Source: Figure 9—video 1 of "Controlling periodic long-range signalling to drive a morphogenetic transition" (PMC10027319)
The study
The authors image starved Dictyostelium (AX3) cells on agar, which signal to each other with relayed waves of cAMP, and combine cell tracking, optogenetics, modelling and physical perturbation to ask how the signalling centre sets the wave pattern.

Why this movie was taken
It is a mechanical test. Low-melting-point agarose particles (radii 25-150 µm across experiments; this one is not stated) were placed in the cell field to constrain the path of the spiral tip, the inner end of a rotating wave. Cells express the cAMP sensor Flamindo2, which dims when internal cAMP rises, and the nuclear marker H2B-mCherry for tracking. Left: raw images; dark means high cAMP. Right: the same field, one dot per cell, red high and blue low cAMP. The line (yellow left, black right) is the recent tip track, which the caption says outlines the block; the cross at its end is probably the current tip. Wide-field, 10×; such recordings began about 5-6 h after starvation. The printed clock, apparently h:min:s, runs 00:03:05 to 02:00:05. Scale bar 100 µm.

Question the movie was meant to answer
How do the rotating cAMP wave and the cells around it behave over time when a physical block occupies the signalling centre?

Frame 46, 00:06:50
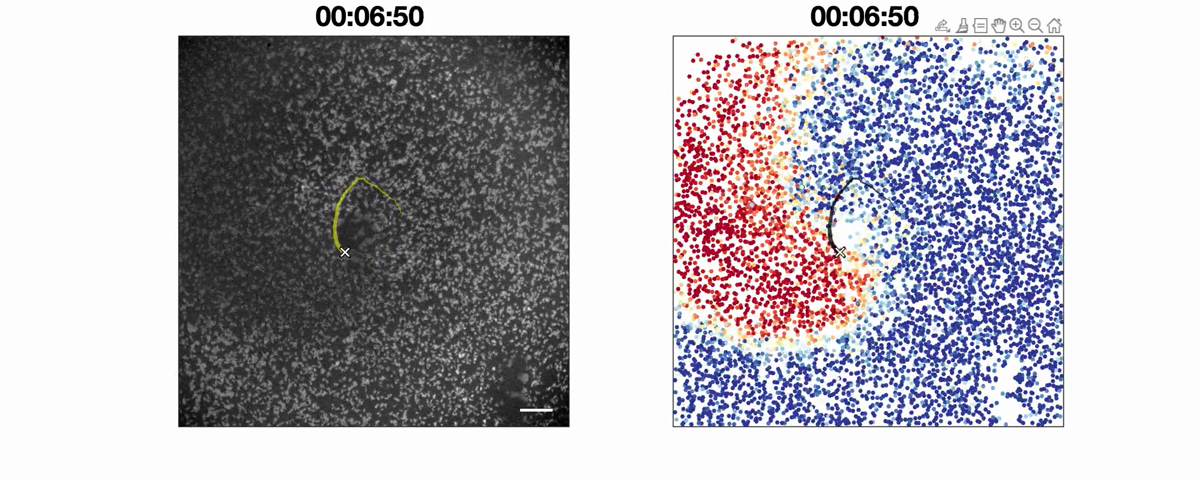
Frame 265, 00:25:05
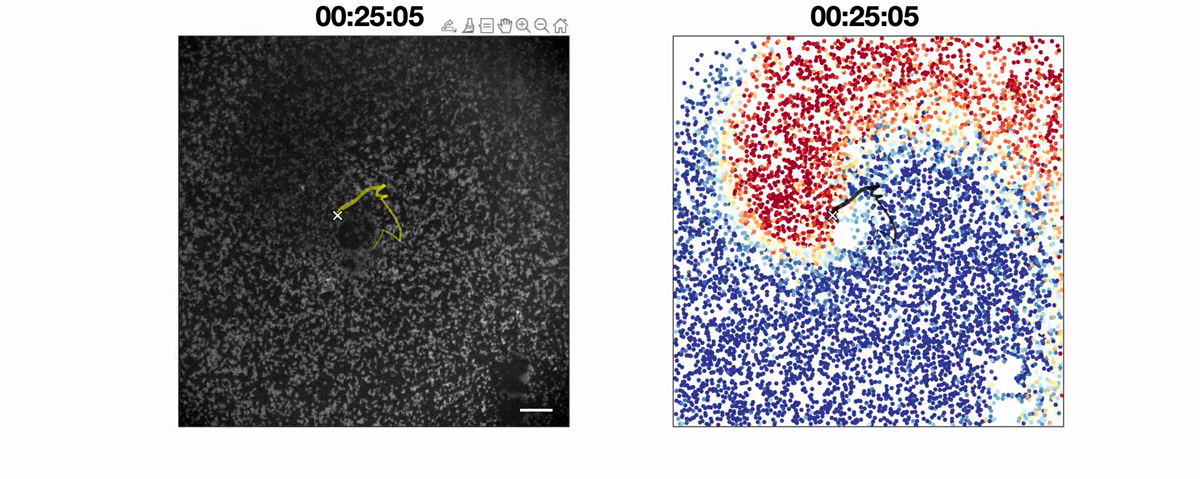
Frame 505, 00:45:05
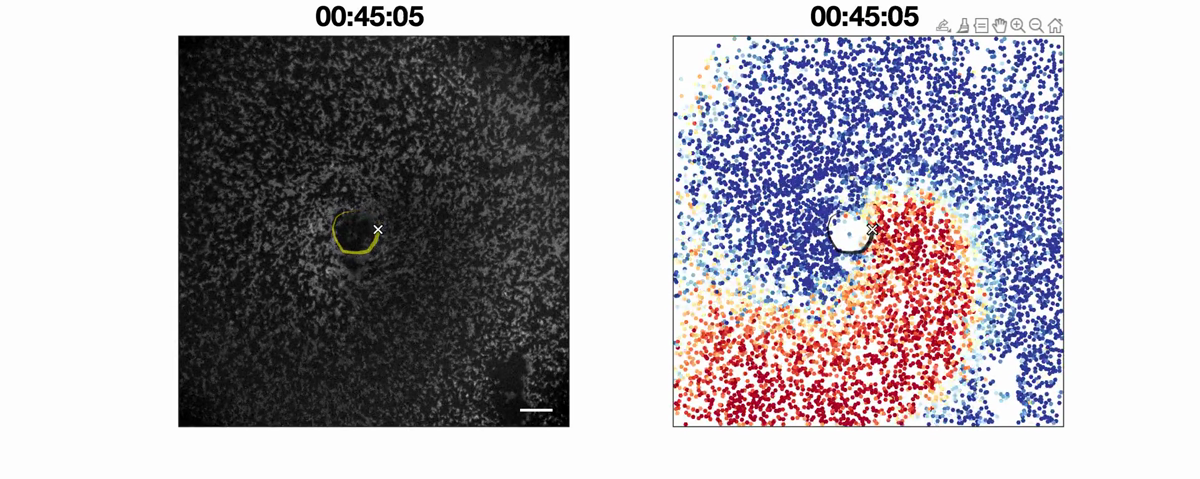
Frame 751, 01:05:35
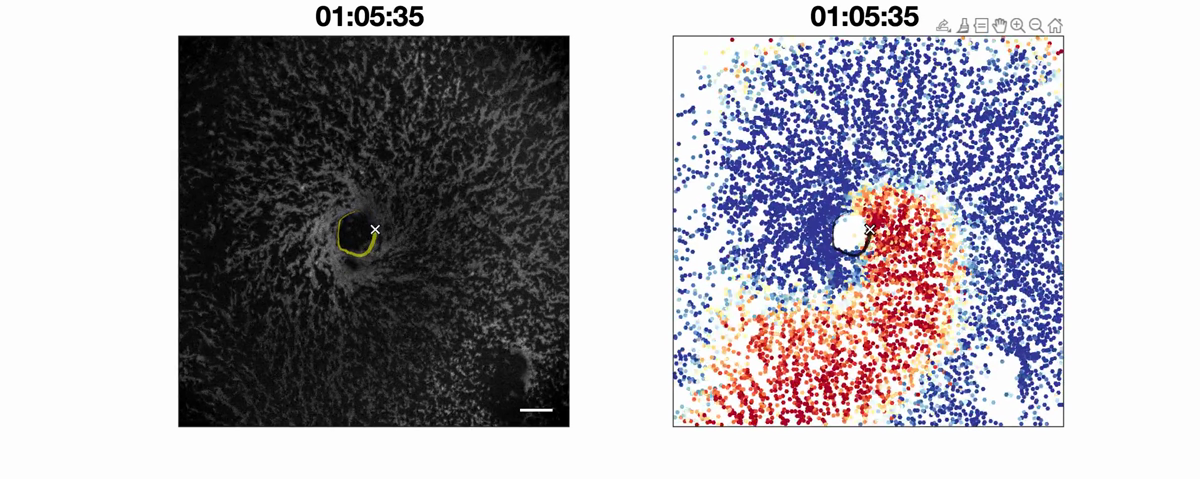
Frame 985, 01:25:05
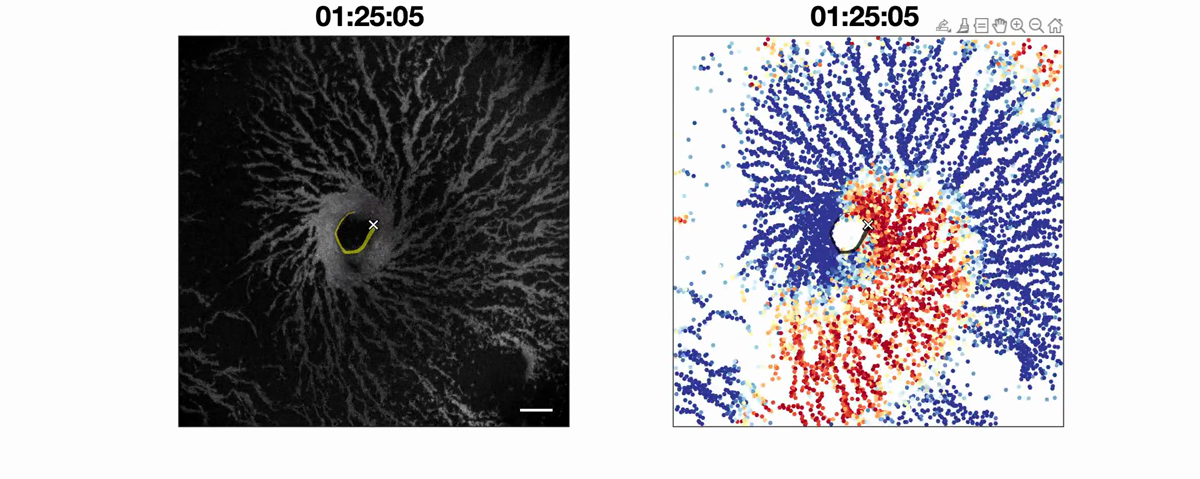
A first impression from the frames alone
Rotation quickens while the pinned loop hardly changes size. Seen: between about 45 and 65 min the tip follows the block's edge on a path of about 130-140 µm, yet the turn time falls from about 4.3 to 4.0 min as cells crowd and streams start. Inference: a tightening loop is not needed for this part of the speed-up, so rising excitability, faster recovery or local crowding is a likelier driver. This tests the idea that the geometry of the tip's path sets the pacemaker rate. It is one block of one size, and the loop does shrink before and after this window.

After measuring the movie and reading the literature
Pinned cAMP spiral quickens without much tightening
In one movie, a rotating signalling wave circling a gel bead speeds up by about a tenth in 20 minutes while its path shrinks by roughly 0-7%, an effect the authors already plot for three bead sizes and use as their main test.

Starved Dictyostelium cells relay cAMP in rotating spirals. As aggregation begins, the spiral turns faster and its tip circles a smaller path. Does the tighter path drive the faster turning, or do cells become easier to excite, with the path following? An agarose block that keeps the tip from tightening is the natural test. The first reader noticed that between 45 and 65 minutes the turn time falls while the loop barely changes.

First, what counts against it. This is one blocked spiral and five turns. When I slid the 20-minute window through the movie, this was the only one of 19 in which the period clearly fell more than the loop by both loop measures; five minutes later the two fall together. One of three unblocked spirals also pauses in tightening at this age, so the pause need not be the block's doing. Crowding at the block's rim rises from 0.51 to 0.73 in the same window. Testing density against period across blocks cannot be done from one movie, and excitability was not measured.

What is seen: the period falls from 4.28 to 3.86 min, equally near and far from the block, a drop of 9.7% with an interval of 6.3-12.4%. The loop shrinks 7% by area and 0.6% by median radius, with wide intervals. Tip speed is flat, so a critic could give most of the change to a slightly shorter path.

The whole record speaks against path length as the governor. From 5 to 45 min the loop halves while the period falls 16%; from 65 to 85 min the loop shrinks about 20% and the period 3%. The block stays near 120 µm across until about 90 min. Two of three unblocked spirals, those with usable phase, quicken over the same 20 minutes on smaller loops. Rising excitability fits, helped by the paper's finding that waves slow as their period shortens, but this is inference.

None of it is new. The paper states that pinned spirals cannot fully contract yet steadily speed up, and concludes that contraction is a consequence and not a driver. Figure 9C plots this for three of three block sizes; the 50 µm trace levels off near 70 µm while the period keeps falling. The model figure and cartoon say the same.

Verdict: quickening confirmed, near-constant loop only partly and only in a favourable window, cause plausible but not isolated, already reported. The leftover is the separate timing of quickening and tightening in one spiral.

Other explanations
1) Residual loop tightening at constant tip speed. For: by area the loop shrinks about 7%, which at constant speed gives most of the fall; in the 50-70 min window period and loop fall together. Against: over 65-85 min the loop shrinks 19.5% but the period only 3.2%. About 12% as the main driver; a contribution in this window is likely.
2) Local crowding raising collective relay. For: rim cover rises from 0.51 to 0.73 in the window. Against: the period fell 16% over 5-45 min with less crowding (cover in the 30-50 px ring 0.33 at 10 min, 0.49 at 40 min), and cover reached 0.82 at 85 min while the period almost stalled. The paper argues against density at onset in unblocked spirals (Fig 6B-C). About 16%. The needed test, period against density across blocked spirals, cannot be run on one movie.
3) Artefact (clock, tip jitter, splicing). Clock and frame interval agree at 5 s; tip and dot phases agree. Under 2%. Tip jitter does widen the loop error: the authors place the tip at the mean position of nearby maximally active cells.
4) The pause is not caused by the block (about the cause of the plateau, not of the quickening). For: 1 of 3 unblocked spirals also pauses; Fig 4D by eye suggests a second slows. Not excluded.

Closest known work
PMC10027319 (opened) is the nearest: same movie, same measurements, same conclusion, plus three block sizes and a model. Left as new: only the numbers for separate time windows in this one spiral.
PMC9411171 (opened, selected passages): simulated spirals round a circular obstacle, citing work that pinning depends on obstacle size; no living cells, no maturing medium.
PMC2699541 (opened, selected passages): Dictyostelium model in which cells change properties over development; no physical block found in the passages read.
PMC6408547 (abstract only): model in which centre frequency depends on cell density; bears on the crowding rival.
Siegert & Weijer 1989, as cited in the source, not opened: caffeine lowers excitability and enlarges the tip circle.

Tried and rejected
Sliding the 20-min window showed that the first reader's window is the most favourable of 19. Unconstrained cross matching for tip radius in unblocked movies failed; a constrained version gives medians that fall as Fig 4D does until about 65 min but fails later, so only its early values are used. Wave phase in Fig 4 video 2 was lost after about 65 min. Early hole-size estimates leaked between cells and were replaced by; the first attempt crashed. Fig 4D and 9C values were read by eye. Six literature searches found no other Dictyostelium experiment with a block, in open papers only.

